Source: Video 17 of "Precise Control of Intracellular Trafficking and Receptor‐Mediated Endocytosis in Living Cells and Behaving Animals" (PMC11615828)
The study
The authors build a tool meant to tether chosen vesicles to the cytoskeleton on demand. One dimerizing domain (FKBP) is fused to a vesicle marker and its partner (FRB) to a microtubule-binding protein (EMTB); rapamycin makes the two domains bind each other.

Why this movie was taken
It is part of the tests of the tool's specificity. Two markers are filmed in the same cell, most likely COS7 (the detailed legend was not available). Top row, green: TGN38-mNeon-FKBP, marking post-Golgi vesicles and carrying FKBP. Bottom row, red: Pex-mCh, marking peroxisomes and lacking FKBP. The microtubule construct, presumably EMTB-CFP-FRB, is not shown. Left: whole view with a white box; middle: enlarged boxed region; right: tracks, probably coloured by mean speed (no colour key is shown). The clock runs from 0 to 180 s over 73 frames, about 2.5 s apart. Scale bars 10 µm (left) and 5 µm (middle); the right-hand bar is unlabelled. Rapamycin (100 nM in related experiments) is expected, but its time of addition is not marked.

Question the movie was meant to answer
How does each of the two labelled populations move over the recording, and does its movement change when rapamycin is used to tether the FKBP-tagged one?

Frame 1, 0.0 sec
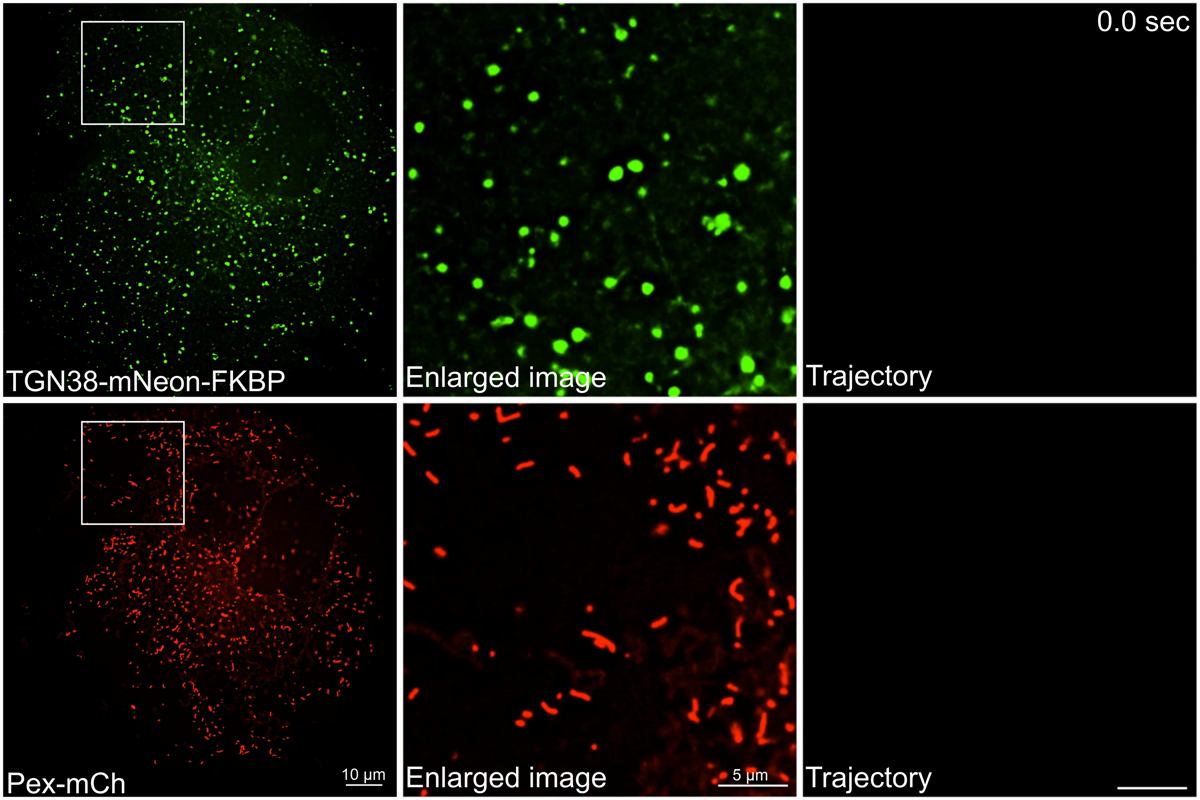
Two organelle populations share one cytoplasm and probably one microtubule network, but only one can be captured by the tool. TGN38 normally cycles between the trans-Golgi network, plasma membrane and endosomes, and its carriers travel along microtubules with kinesin and dynein. In other mammalian cells most peroxisomes jiggle locally, and only a minority make long microtubule runs. Rapamycin should link FKBP on the TGN38 vesicles to FRB on the microtubule-bound EMTB, anchoring them against their motors, while peroxisomes, lacking FKBP, should keep their usual motion. If peroxisomes slowed too, that would suggest damage to the tracks or motors rather than specific tethering.

At the start, TGN38 vesicles are spread out to the cell edge and crowd beside the nucleus, where the Golgi and microtubule-organizing centre probably lie. Many are round and some reach about 1 µm, large for single post-Golgi carriers, so endosomes or swelling from overexpression may contribute. Peroxisomes are separate dots and short rods, sparser toward the periphery of the enlarged region; their different shapes and positions show that the two markers label largely distinct compartments. No tracks exist yet, so this frame cannot reveal motility or whether rapamycin is already acting.

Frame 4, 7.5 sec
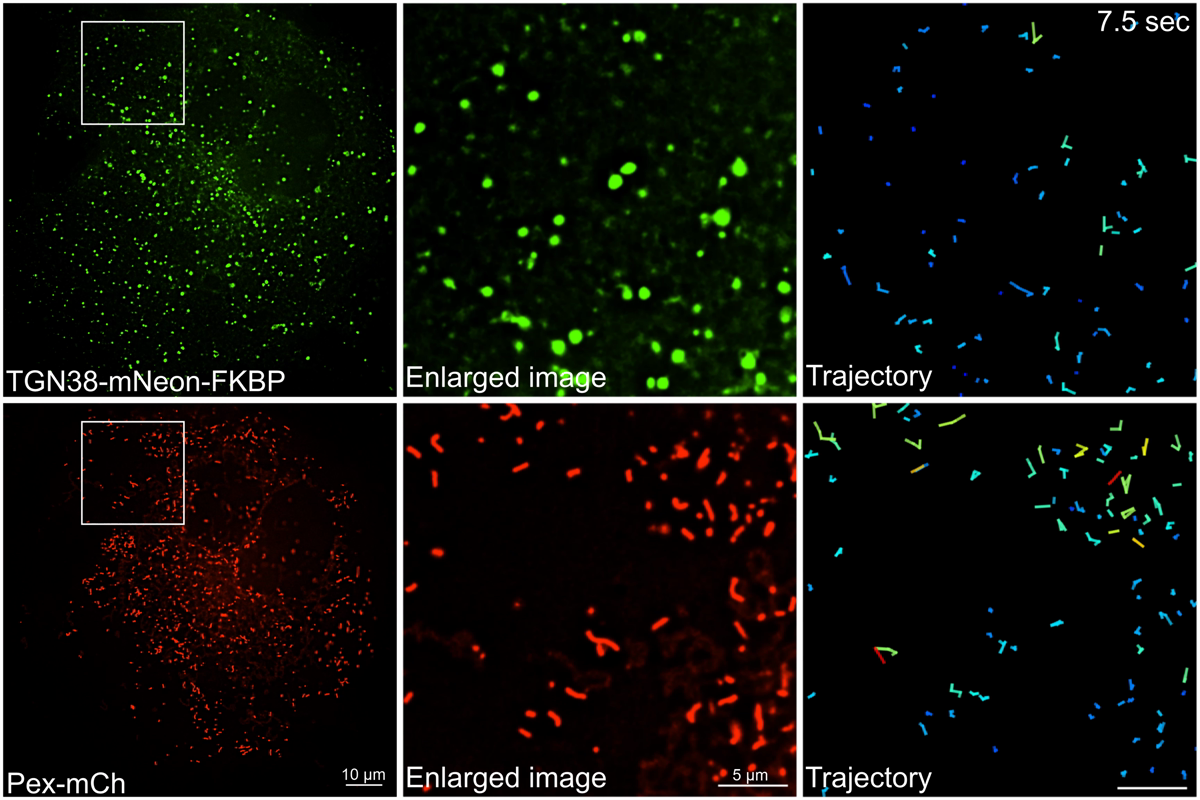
Over these first 7.5 s the TGN38 vesicles travel a little less than the peroxisomes beside them, and both are probably showing their resting motion. No sign of rapamycin addition is on screen, so this is most simply the untethered baseline. TGN38 vesicles typically step about 0.2 µm in 2.5 s and often turn back; the large round ones keep their neighbours, and only a few make short, straighter excursions. Large endosome-like vesicles may move slowly because of drag, or because kinesin and dynein pull against each other.

Peroxisomes reorient and typically step about 0.3 µm; a small minority step 1 µm or more, at least 0.4 µm/s, within the range of motor-driven movement. Their tracks are shorter and slower in the lower inner part of the region than in the upper part, so mobility varies locally. Several fast tracks form sharp V shapes, suggesting reversals between opposing motors or tugging by moving microtubules. The fastest single-step tracks in the crowded group could be linking errors at 2.5 s sampling. Motile organelles of both kinds argue against any general transport block at the start.

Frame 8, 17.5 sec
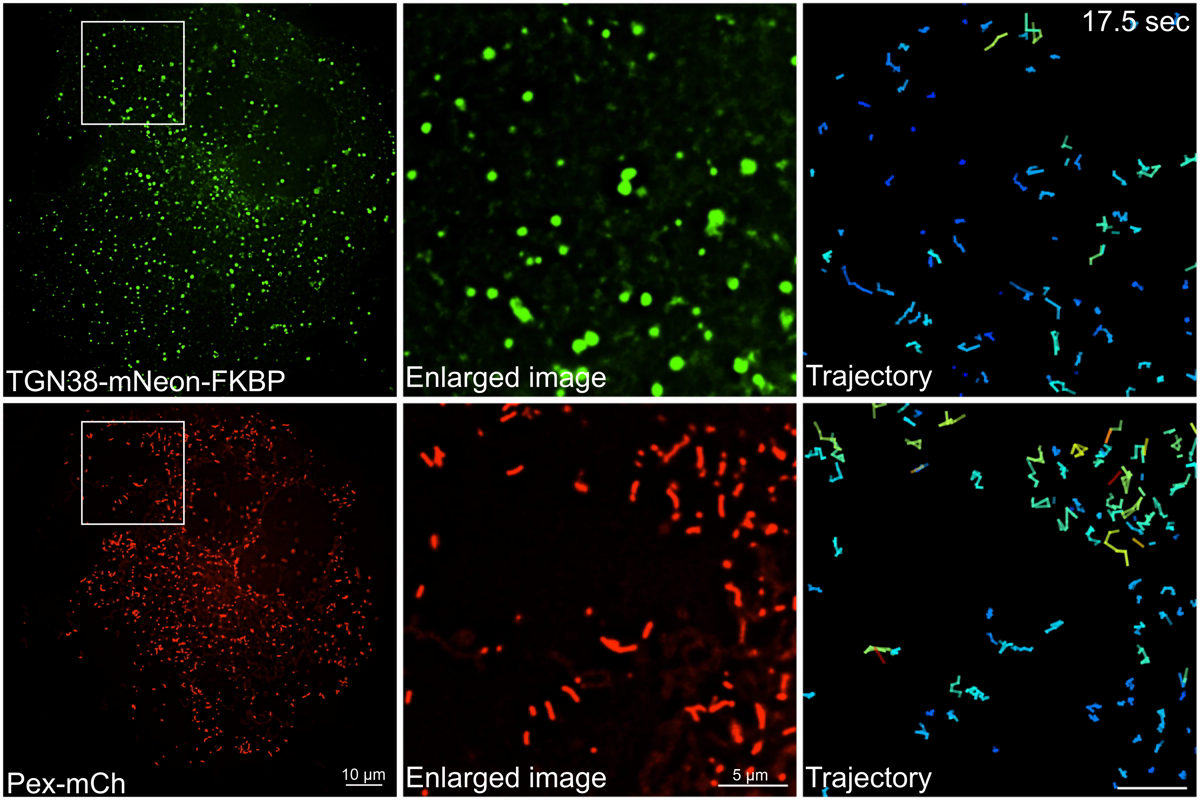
Neither population changes its behaviour over these 10 s, so this still looks like a steady baseline. Most TGN38 vesicles stay within about a micrometre of where they were, and their tracks thicken into small knots. The confinement is not absolute: one vesicle toward the periphery creeps along a smooth, slow path, and another seems to jump 1-2 µm from its neighbour and then drift partly back. Large vesicles also swing around or touch each other without clearly fusing. Weakly motile endosomes, tugged by opposing motors or carried by bending microtubules, could move this way without any artificial tether.

Peroxisomes still take larger steps, especially in the crowded upper group, where tracks fold into zigzags; an isolated rod turns repeatedly with little net travel. This qualifies the earlier motor-run reading: much of their motion is back-and-forth, probably from opposing motors, microtubule shaking or ER contacts. With no rapamycin addition indicated yet, the contrast between populations more likely reflects organelle type than tethering.

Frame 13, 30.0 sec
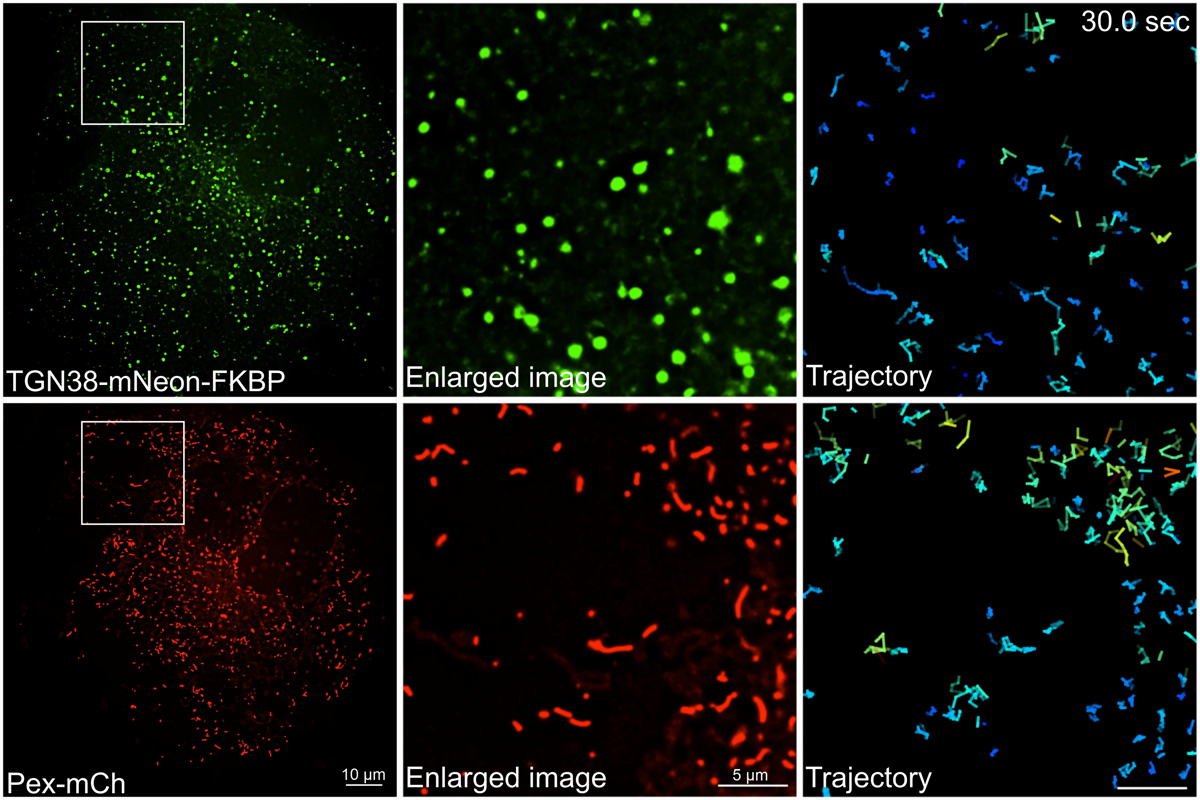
The regime persists: most TGN38 vesicles stay local while the peroxisomes keep shuffling, with no shared or selective slowdown. The vesicles are far from frozen. Two pairs of large vesicles that were touching move to nearly 2 µm between centres and remain distinct, so contact did not lead to fusion. Each vesicle may be following its own motors or its own flexing microtubule. The creeping peripheral vesicle has added little to its path, so that run has largely stalled. A few new, short, fast TGN38 tracks appear in the inner part of the region; they are probably small carriers, which meet less drag than the large vesicles, although linking errors are possible.

Peroxisomes turn as well as shift: a crossed cluster near the periphery opens into separate rods, and rods in the lower group swing to a new orientation. Their tracks mostly fold back into tangles, so active shaking contributes more than sustained transport. The difference between the populations is therefore one of step size, not of long runs versus immobility.

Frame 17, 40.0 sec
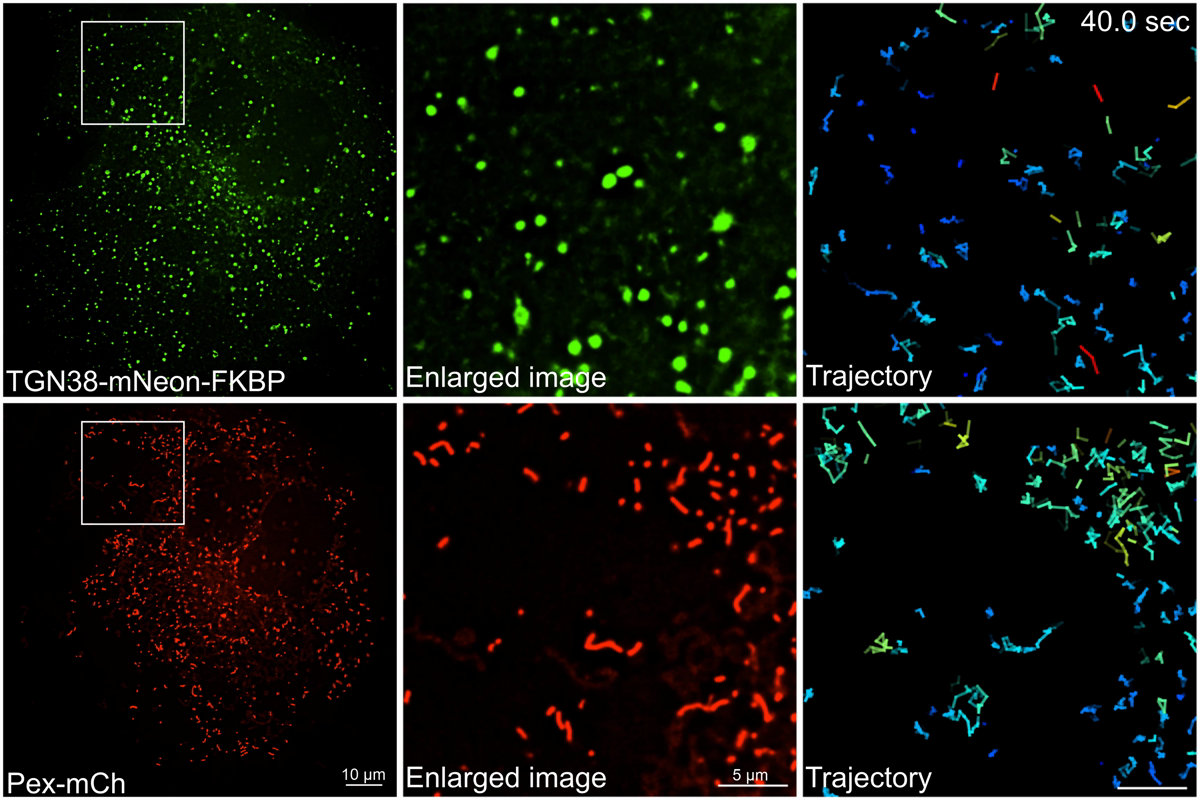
The two populations keep their overall behaviour, but one TGN38 vesicle now breaks clearly from the local majority. A small carrier in the inner, nuclear-side part of the region passes between larger vesicles, covering about 3 µm in 7.5 s without turning back. That is 0.4-0.5 µm/s, a speed consistent with kinesin or dynein, so microtubules and motors support directed transport here. Small carriers meet less drag than large ones and may carry a single winning motor team, which could explain why this one travels and its neighbours do not. The other new fast TGN38 tracks are mostly single steps of faint spots and could still be linking errors.

The large vesicles remain local. One separated pair draws back nearly into contact, while another touching pair, still two-lobed at 37.5 s, becomes a single elongated shape by 40 s; overlap in depth is as likely as fusion.

Peroxisomes continue to swivel and shuffle, with isolated rods turning almost in place and the crowded group rearranging. Neither population slows, so the cell's transport remains in its starting state.

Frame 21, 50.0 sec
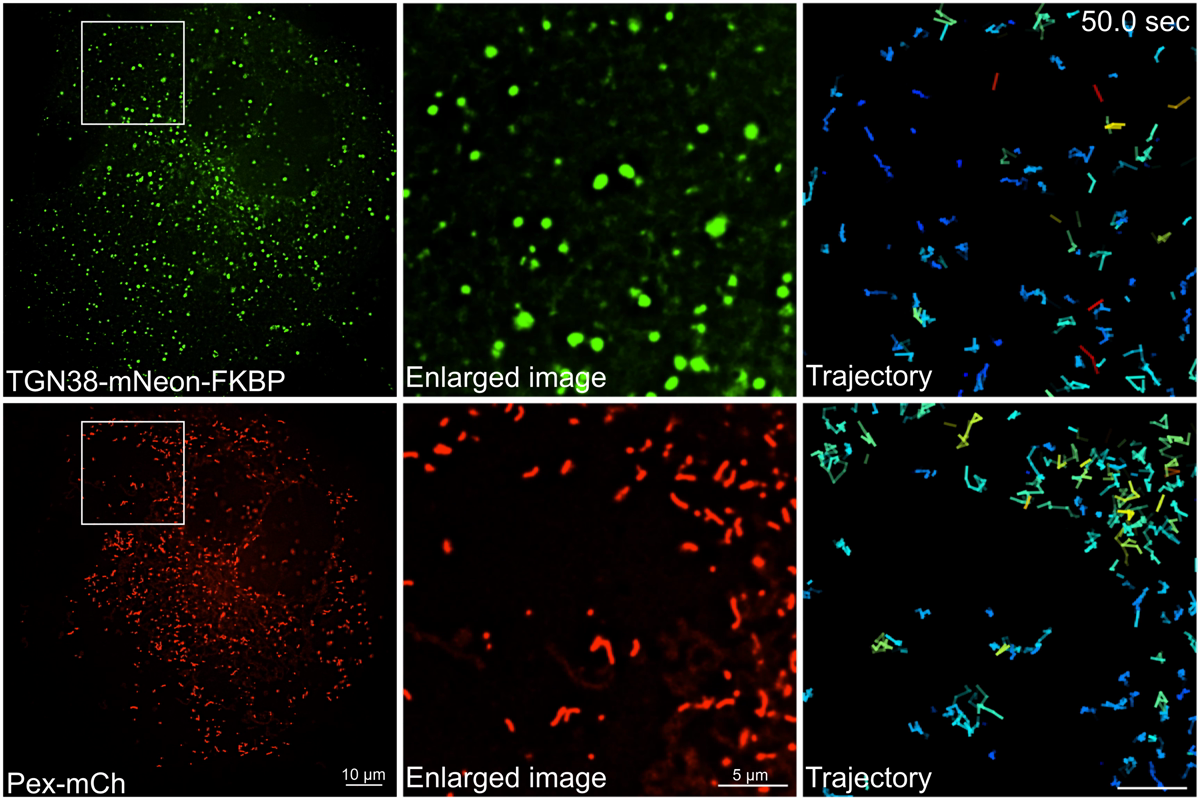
A large TGN38 vesicle in the inner part of the region shows that even big ones can move in bursts. It shifts about 1.5 µm in a single 2.5 s interval (around 0.6 µm/s), then slows beside its neighbour. A brief motor pull or a sliding microtubule could produce this start-and-stop motion. The pair that became one elongated shape rounds up into a single body carrying a thin tail, and does not come apart again by 50 s, which makes fusion more likely than overlap. Beside it a fine TGN38 thread about 6 µm long appears from 45 s, probably an endosomal or trans-Golgi tubule. The central touching pair separates to over 2 µm by 45 s, then begins to close again, so it had not fused.

Peroxisomes still swivel more than they travel: an isolated rod turns repeatedly while drifting little, and the upper group keeps rearranging. In the lower group a long, bent profile becomes two bodies by 42.5 s. It had formed when separate rods met end to end around 30 s, so this is parting of touching organelles rather than fission. Neither population slows overall.

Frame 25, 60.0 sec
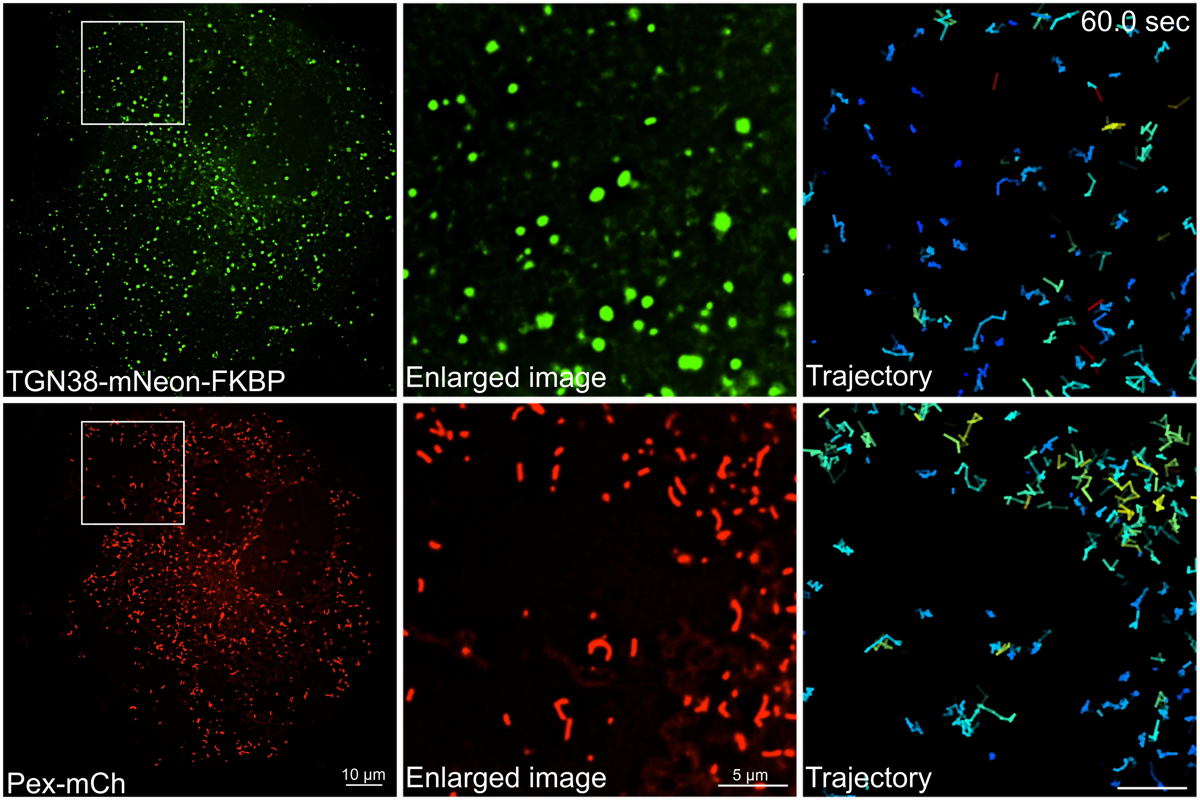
The general regime holds, but a large TGN38 vesicle in the inner, lower part of the region now makes a sustained run, showing that large ones are also transported. It covers nearly 3 µm in 10 s without reversing, swinging past a neighbour that barely moves. Its pace, about 0.4 µm/s at first and slowing to about half that, fits a motor pulling against heavy drag; a sliding microtubule is possible, but would have to spare the neighbour. Most other large vesicles shift by a micrometre or less. The fine TGN38 thread keeps changing shape and can no longer be followed by 60 s, so such tubules are short-lived here. Fewer fast TGN38 tracks remain because old single-step ones are fading; the vesicles themselves move as much as before.

Peroxisomes still mainly bend and turn: an isolated rod swings from oblique to upright with little net travel, and a bent profile curls into a C. That looks like flexible organelles pulled at several points, probably by motors or membrane contacts. They show no slowdown, so the tracks and motors appear functional.

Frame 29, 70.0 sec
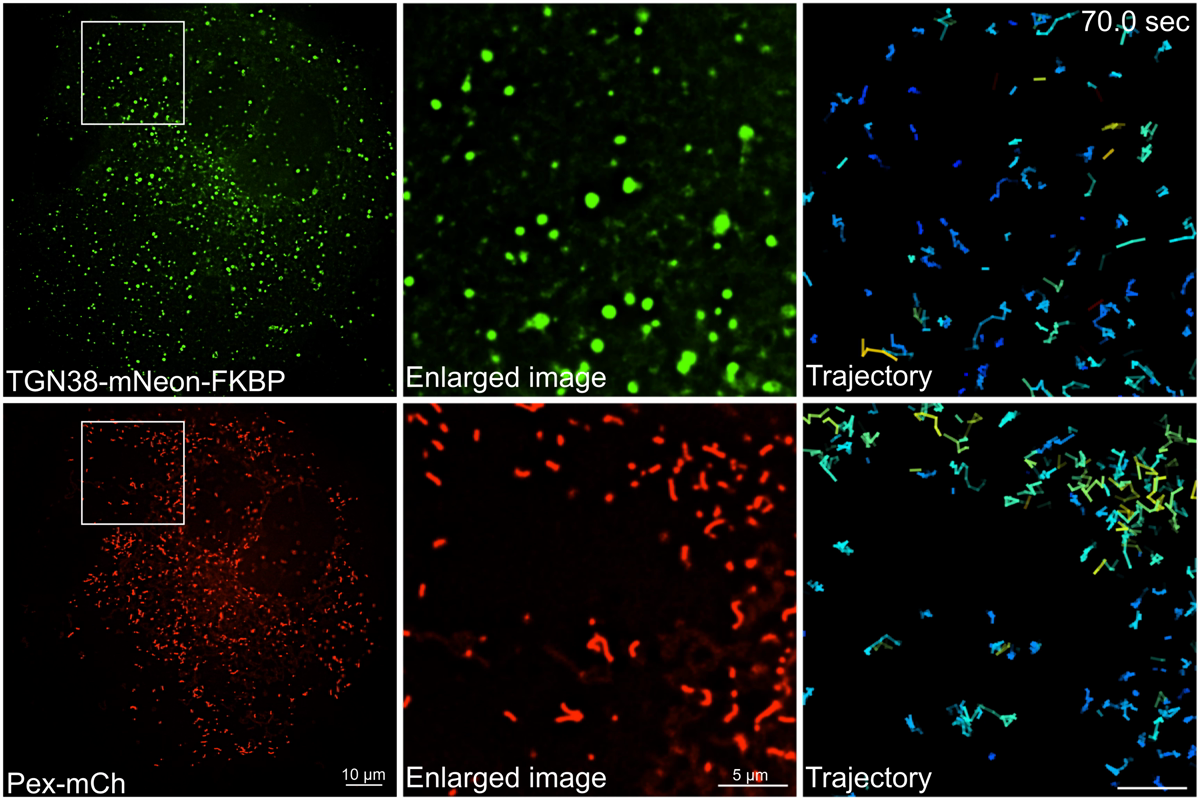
The TGN38 population stays mostly local, yet one small carrier in the outer, lower part of the region makes a short run after shuttling near one spot. It moves inward by just over 1 µm between 65 and 67.5 s (roughly 0.5 µm/s) and touches a slowly drifting neighbour. By 70 s two bodies are again more than 1.5 µm apart, so they met and parted without fusing; whether the carrier passed or pushed its neighbour cannot be told. Dynein pulling is a plausible cause of the inward step. A touching pair of large vesicles pivots from side-by-side to nearly upright, mostly between 62.5 and 65 s, while keeping two lobes. They may share an attachment or be dragged by one moving filament, so large vesicles can rotate while hardly travelling.

Peroxisomes remain restless: an upright rod swings almost flat within 2.5 s, the C-shaped one uncurls into a hooked form, and the two arms of a V in the lower group fold closer. This supports repeated local pulling on flexible organelles. Neither population slows.

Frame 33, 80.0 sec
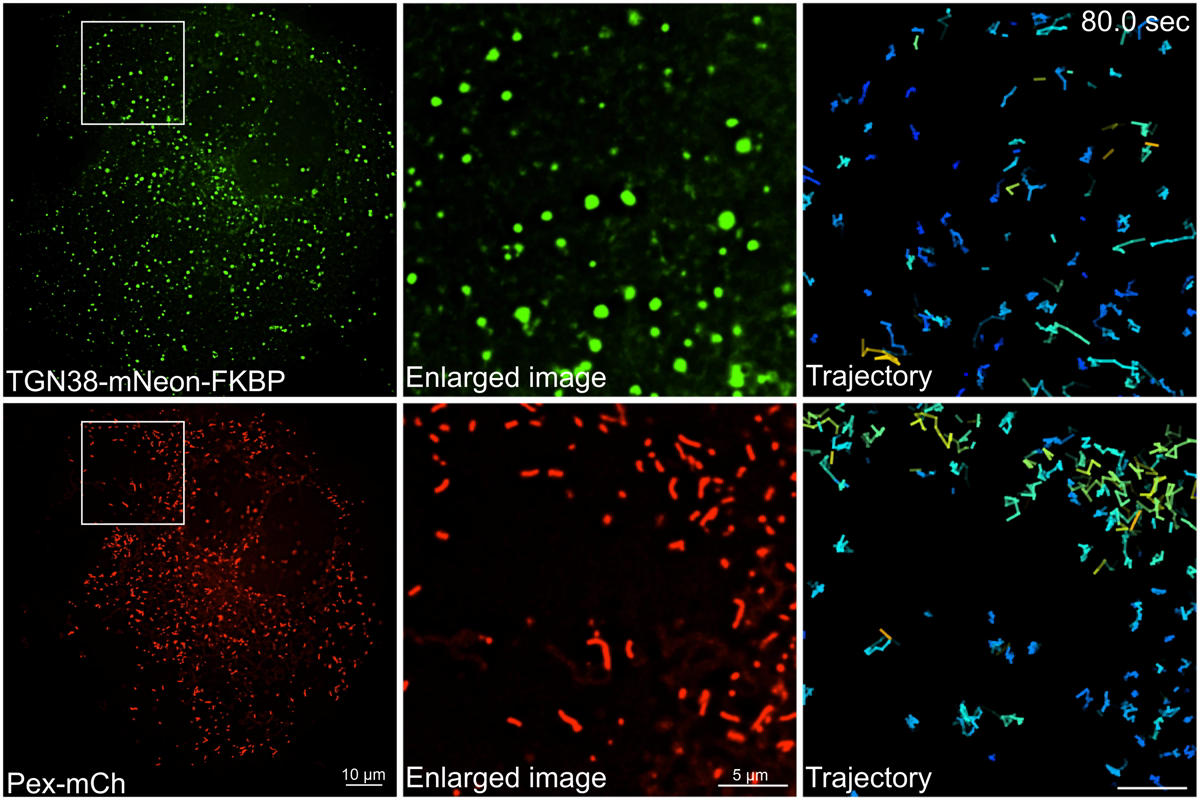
Directed TGN38 transport becomes more obvious: two vesicles make inward runs while most others stay near their places. The large pair I had suggested shared an attachment comes apart at 72.5 s. One member stays put while the other travels inward, nearly 4 µm in 10 s (about 0.4 µm/s) without reversing, until it merges into a crowded cluster and is hard to resolve. That speed and direction fit dynein. A smaller vesicle just above moves nearly 3 µm on a similar heading, perhaps along a neighbouring microtubule of the same polarity.

By contrast, one of the central large vesicles approaches its stationary neighbour, touches it at 75 s, then jumps back over 1 µm between 77.5 and 80 s. Reversing motors, or elastic recoil of a bent microtubule, could cause this.

Peroxisomes keep turning: one rod stands upright at 72.5 s and lies nearly flat again by 75 s, and the hook becomes a mostly straight rod. With TGN38 runs continuing and peroxisomes unslowed, both kinds of organelle are still freely using their tracks.

